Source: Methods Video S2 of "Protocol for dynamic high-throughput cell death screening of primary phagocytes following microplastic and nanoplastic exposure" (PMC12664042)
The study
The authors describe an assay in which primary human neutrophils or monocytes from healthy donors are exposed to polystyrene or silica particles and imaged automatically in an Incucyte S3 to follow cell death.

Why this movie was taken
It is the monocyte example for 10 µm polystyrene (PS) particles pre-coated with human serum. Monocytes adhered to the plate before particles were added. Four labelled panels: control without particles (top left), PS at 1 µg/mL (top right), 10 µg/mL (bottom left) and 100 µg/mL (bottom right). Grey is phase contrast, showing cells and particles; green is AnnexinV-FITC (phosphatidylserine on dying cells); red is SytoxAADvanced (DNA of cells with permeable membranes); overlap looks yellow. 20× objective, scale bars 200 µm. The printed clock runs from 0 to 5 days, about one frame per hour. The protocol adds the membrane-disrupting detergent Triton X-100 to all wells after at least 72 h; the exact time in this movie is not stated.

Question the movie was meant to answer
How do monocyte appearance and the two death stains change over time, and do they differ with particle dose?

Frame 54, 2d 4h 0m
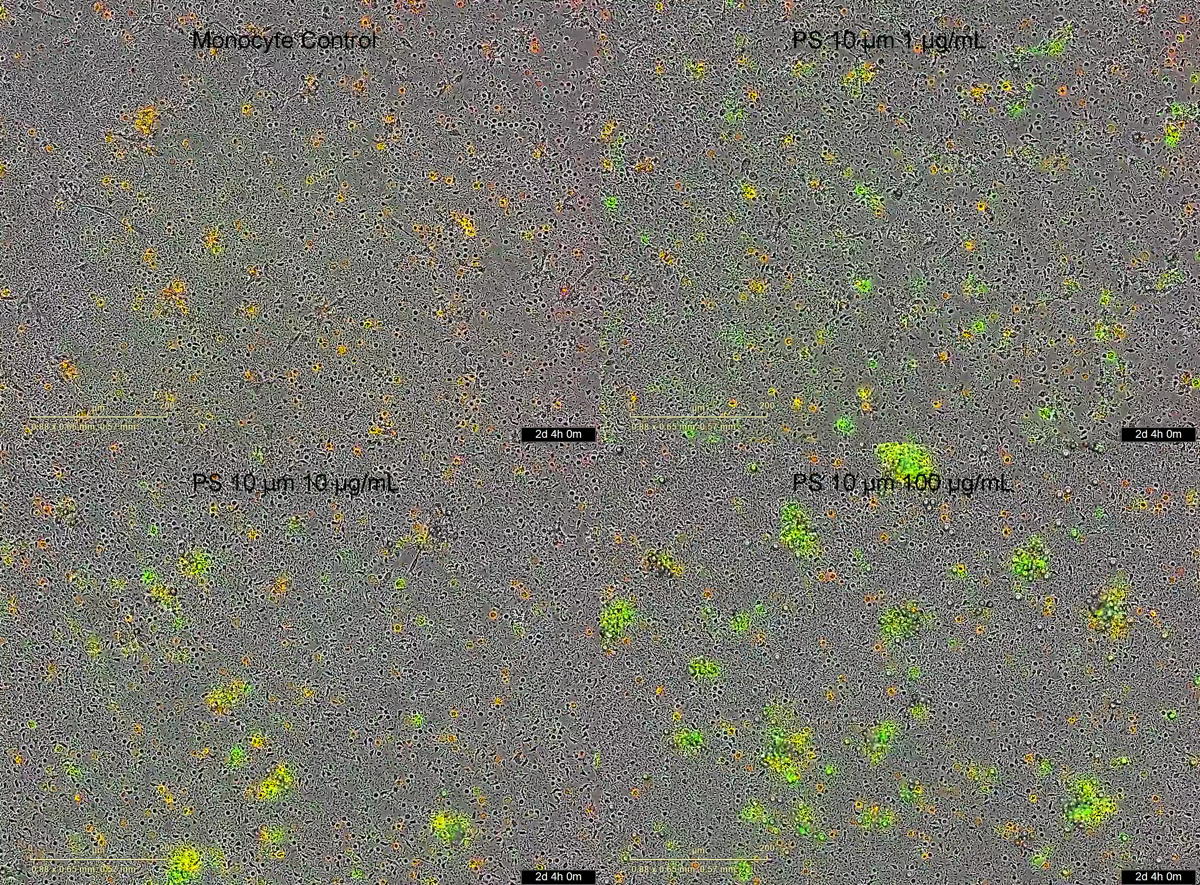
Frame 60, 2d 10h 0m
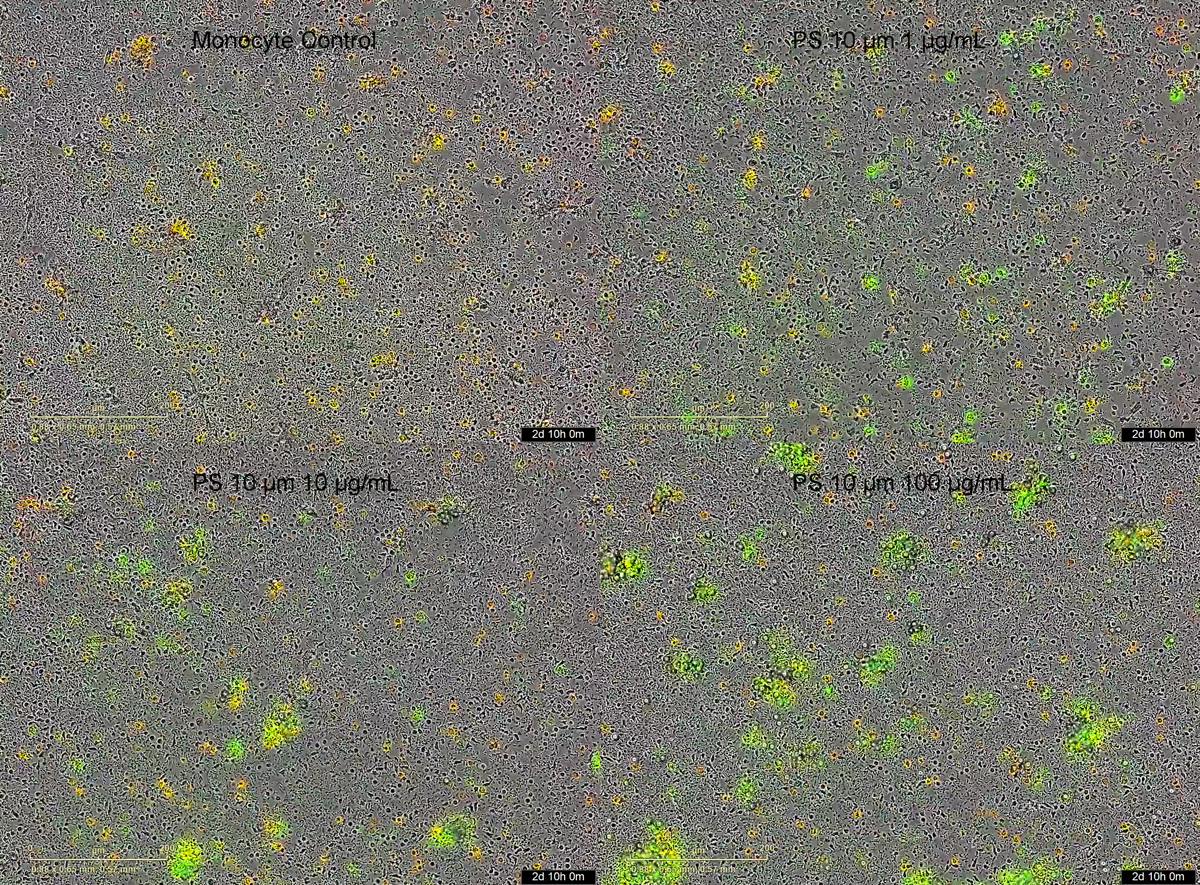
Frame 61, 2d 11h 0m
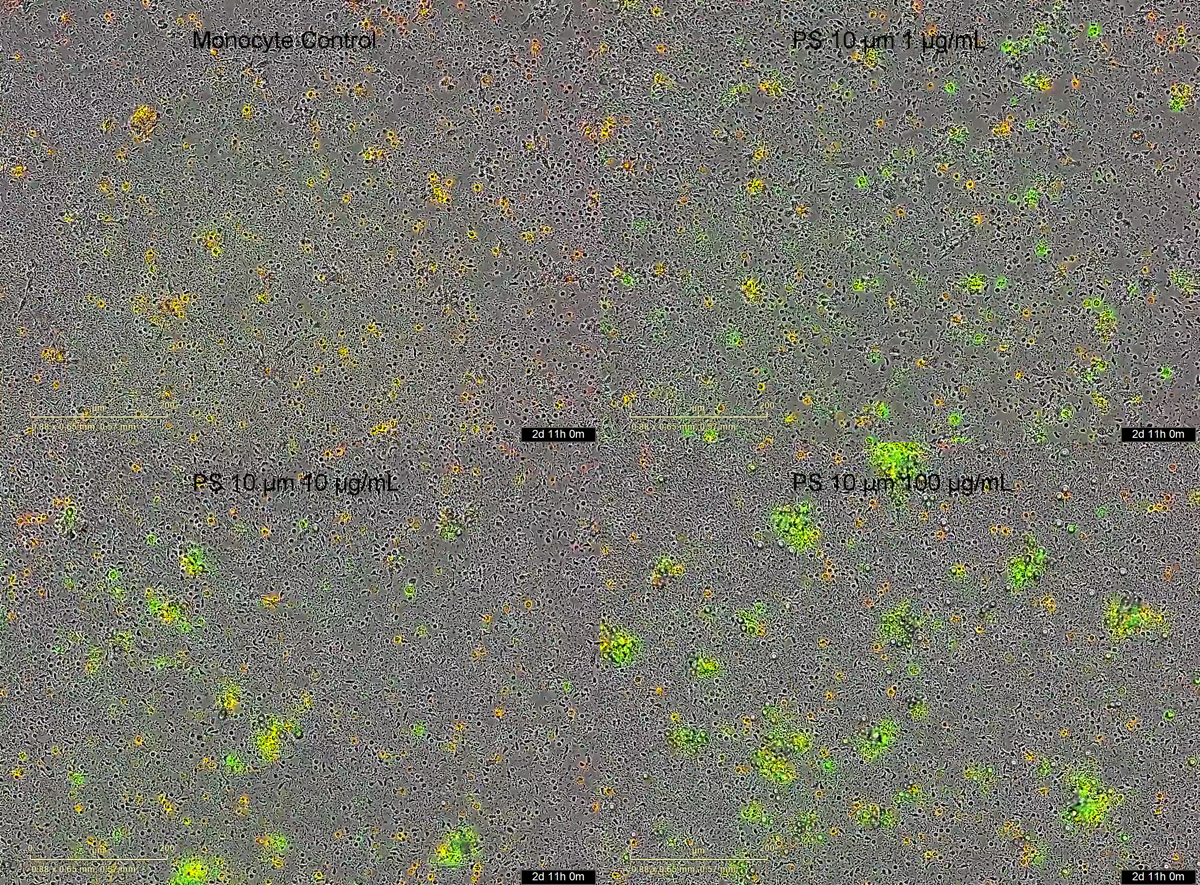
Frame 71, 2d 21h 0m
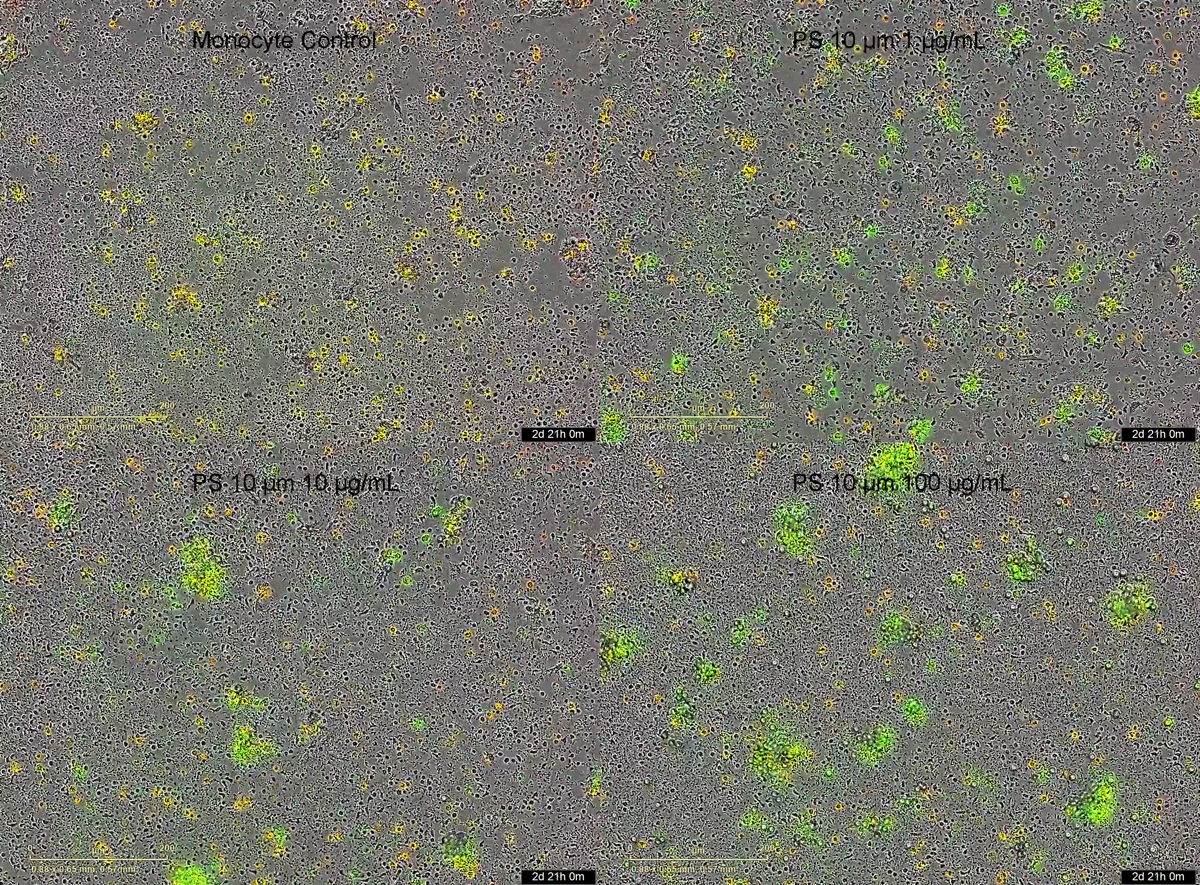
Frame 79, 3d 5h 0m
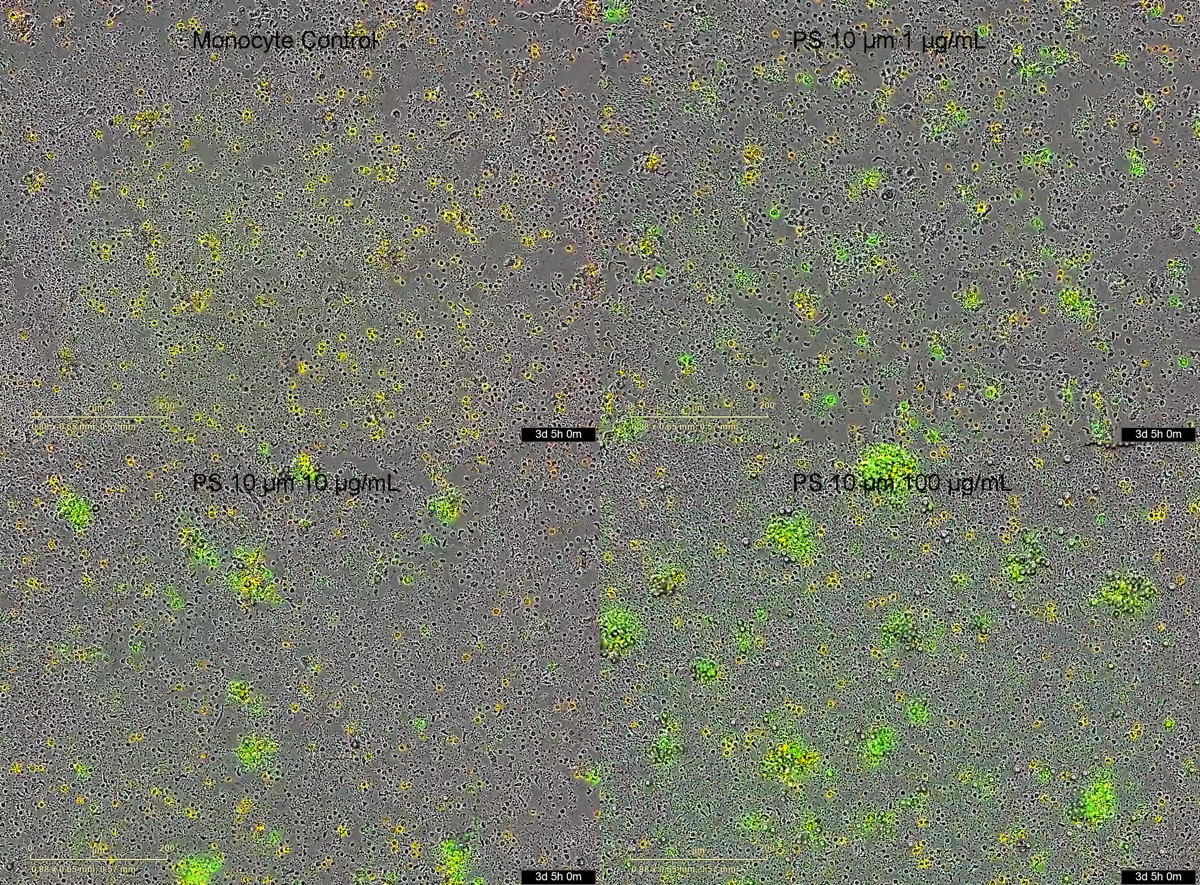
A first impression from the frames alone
Cells sweep a carpet of micrometre grains into AnnexinV-bearing heaps, most clearly at the lowest bead dose. Seen: grains thicken into a near-continuous carpet in all wells during the first day; from about 50 h the 1 µg/mL well develops smooth bare ground beside grain-rich, AnnexinV-positive heaps, while the 100 µg/mL ground stays densely carpeted. Grain-rich ground there carries about twice the AnnexinV of bared ground. Inference: living cells, possibly maturing to macrophages, gather platelets, vesicles or apoptotic fragments. This is a house-keeping behaviour that a death readout would count as apoptosis, and it is not ordered by bead dose.

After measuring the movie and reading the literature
Blood cells clear grainy ground until detergent step
In single wells of human monocytes a layer of tiny grains builds up in the first day and from the third day breaks into bare ground and grainy patches; in the well with fewest beads, where clearing is strongest, the pattern keeps changing until what looks like the detergent step and then nearly freezes, and the bead-free well clears too.

What could not be tested comes first. Single grains cannot be followed at 1.46 µm per pixel and one frame per hour, nothing marks platelets or fragments, and each condition is one field. The one test of piling up came out against it: texture in grain-rich ground does not rise while neighbouring ground clears, although texture may saturate.

What is seen is solid as description. Dots among the plated monocytes multiply into a near-continuous carpet over the first day in 4 of 4 wells. From about frame 54 the carpet opens in 3 of 4 wells. By frame 90 smooth ground is 17.8% at 1 µg/mL, 7.1% in the bead-free control, 4.5% at 10 µg/mL and 0.3% at 100 µg/mL. The order survives a contrast-scaled threshold. Beads are therefore not required, and a dose effect cannot be separated from well variation.

Grain-rich ground carries 2.8 times the green of bare ground at 1 µg/mL, and 1.5 to 2.0 times elsewhere. In patches, 30 of 42 at 1 µg/mL carry green against 0 of 44 bare patches. But 27 of the 30 also carry red, and green alone is seen in only 3 of 42, with 1 of 55, 1 of 35 and 0 of 45 in the other wells. Patches thus usually contain permeable nucleated cells. This weakens the picture of nucleus-free debris heaps.

Evidence for live activity is best in the 1 µg/mL well. With cells masked, the texture pattern correlates with itself over ten hours at 0.38-0.42 in four of four windows before frame 92, and 0.88-0.92 in four of four after. I read frame 92 as detergent from an abrupt change with a shared plate shift. The control changes less, 0.53-0.61 to 0.71-0.83. At 10 and 100 µg/mL the texture spread jumps too, so those wells do not count. Neutrophil wells show no similar lasting rise, though several windows failed. This supports dependence on intact cells in one well, not a mechanism.

The claim of a false apoptosis readout is not supported: green-only area is largest at 100 µg/mL, where nothing clears.

The source paper's Figures 2, 6, 7, S1 and S2 do not report carpet or clearing; 2B shows the dots at time zero. Nearest opened paper is PMC4490561, on fragments shed by dying monocytes. What is left as new is the clearing over days. Platelet and nuclear stains in replicate bead-free wells would decide.

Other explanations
1. Grains digested, lysed or detached where cells pass, without gathering (0.25). For: no texture rise in patches. Against: patch green roughly doubles at 1 µg/mL, possibly slow staining.
2. Patches are dying cells breaking up in place while loose grains leave other ground (0.2). For: 27 of 30 green patches at 1 µg/mL also carry red; apoptotic monocytes shed fragments (PMC4490561). Against: patches persist for hours but change shape.
3. Focus, contrast or compression (0.03 as the whole cause). Against: wells differ at similar contrast, order survives normalisation.
4. Low bead dose specifically promotes clearing (0.1). For: 1 > 10 > 100. Against: the bead-free control clears more than 10 and 100; one field each and unequal start.
5. Grains are serum precipitate; not excluded, since the monocyte mixture contains 10% serum.

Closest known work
Nearest opened: PMC4490561, time-lapse of apoptotic human monocytes shedding beaded, nucleus-free apoptotic bodies. Same: monocytes as a source of small fragments. Different: no carpet, clearing or change at detergent. PMC7817612 (opened): activated platelets raise monocyte CD16 and phagocytosis; no imaging of platelet gathering. PMC5261025 (opened by keyword only, a check, no match): live Annexin V kinetic imaging. Abstracts only: PMC10702767, PMC12531028 (antibody-dependent platelet phagocytosis), PMC6286334 (efferocytosis probe). Left as new: a grain layer cleared over days in a live AnnexinV monocyte assay; described only, cause unknown.

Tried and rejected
Against the reading: (a) texture in grain-rich ground does not rise; (b) green-only patches are few, 3/42, 1/55, 1/35, 0/45; (c) green-only area, f50 to f90, is 1.3 to 5.6% (1 µg/mL), 0.1 to 1.1% (control), 2.8 to 7.6% (100), and 2.3 to 3.0% for 10 over f60-90, largest in the uncleared well, so it does not follow clearing; (d) the first remodelling test mixed in cells and texture spread, and one-hour correlation in the control did not change (0.87, 0.88), so I repeated it with cells masked; (e) clearing in the control disproves a bead requirement.
Other limits: strict local-SD voids found under 2%; registration is rough, peak correlation 0.10-0.27; several neutrophil windows fail from drift beyond the search range (values 0.06-0.34); frames 50 (10 µg/mL) and 79 (100 µg/mL) have raised green background; the off-cell fraction in a check is uninformative.

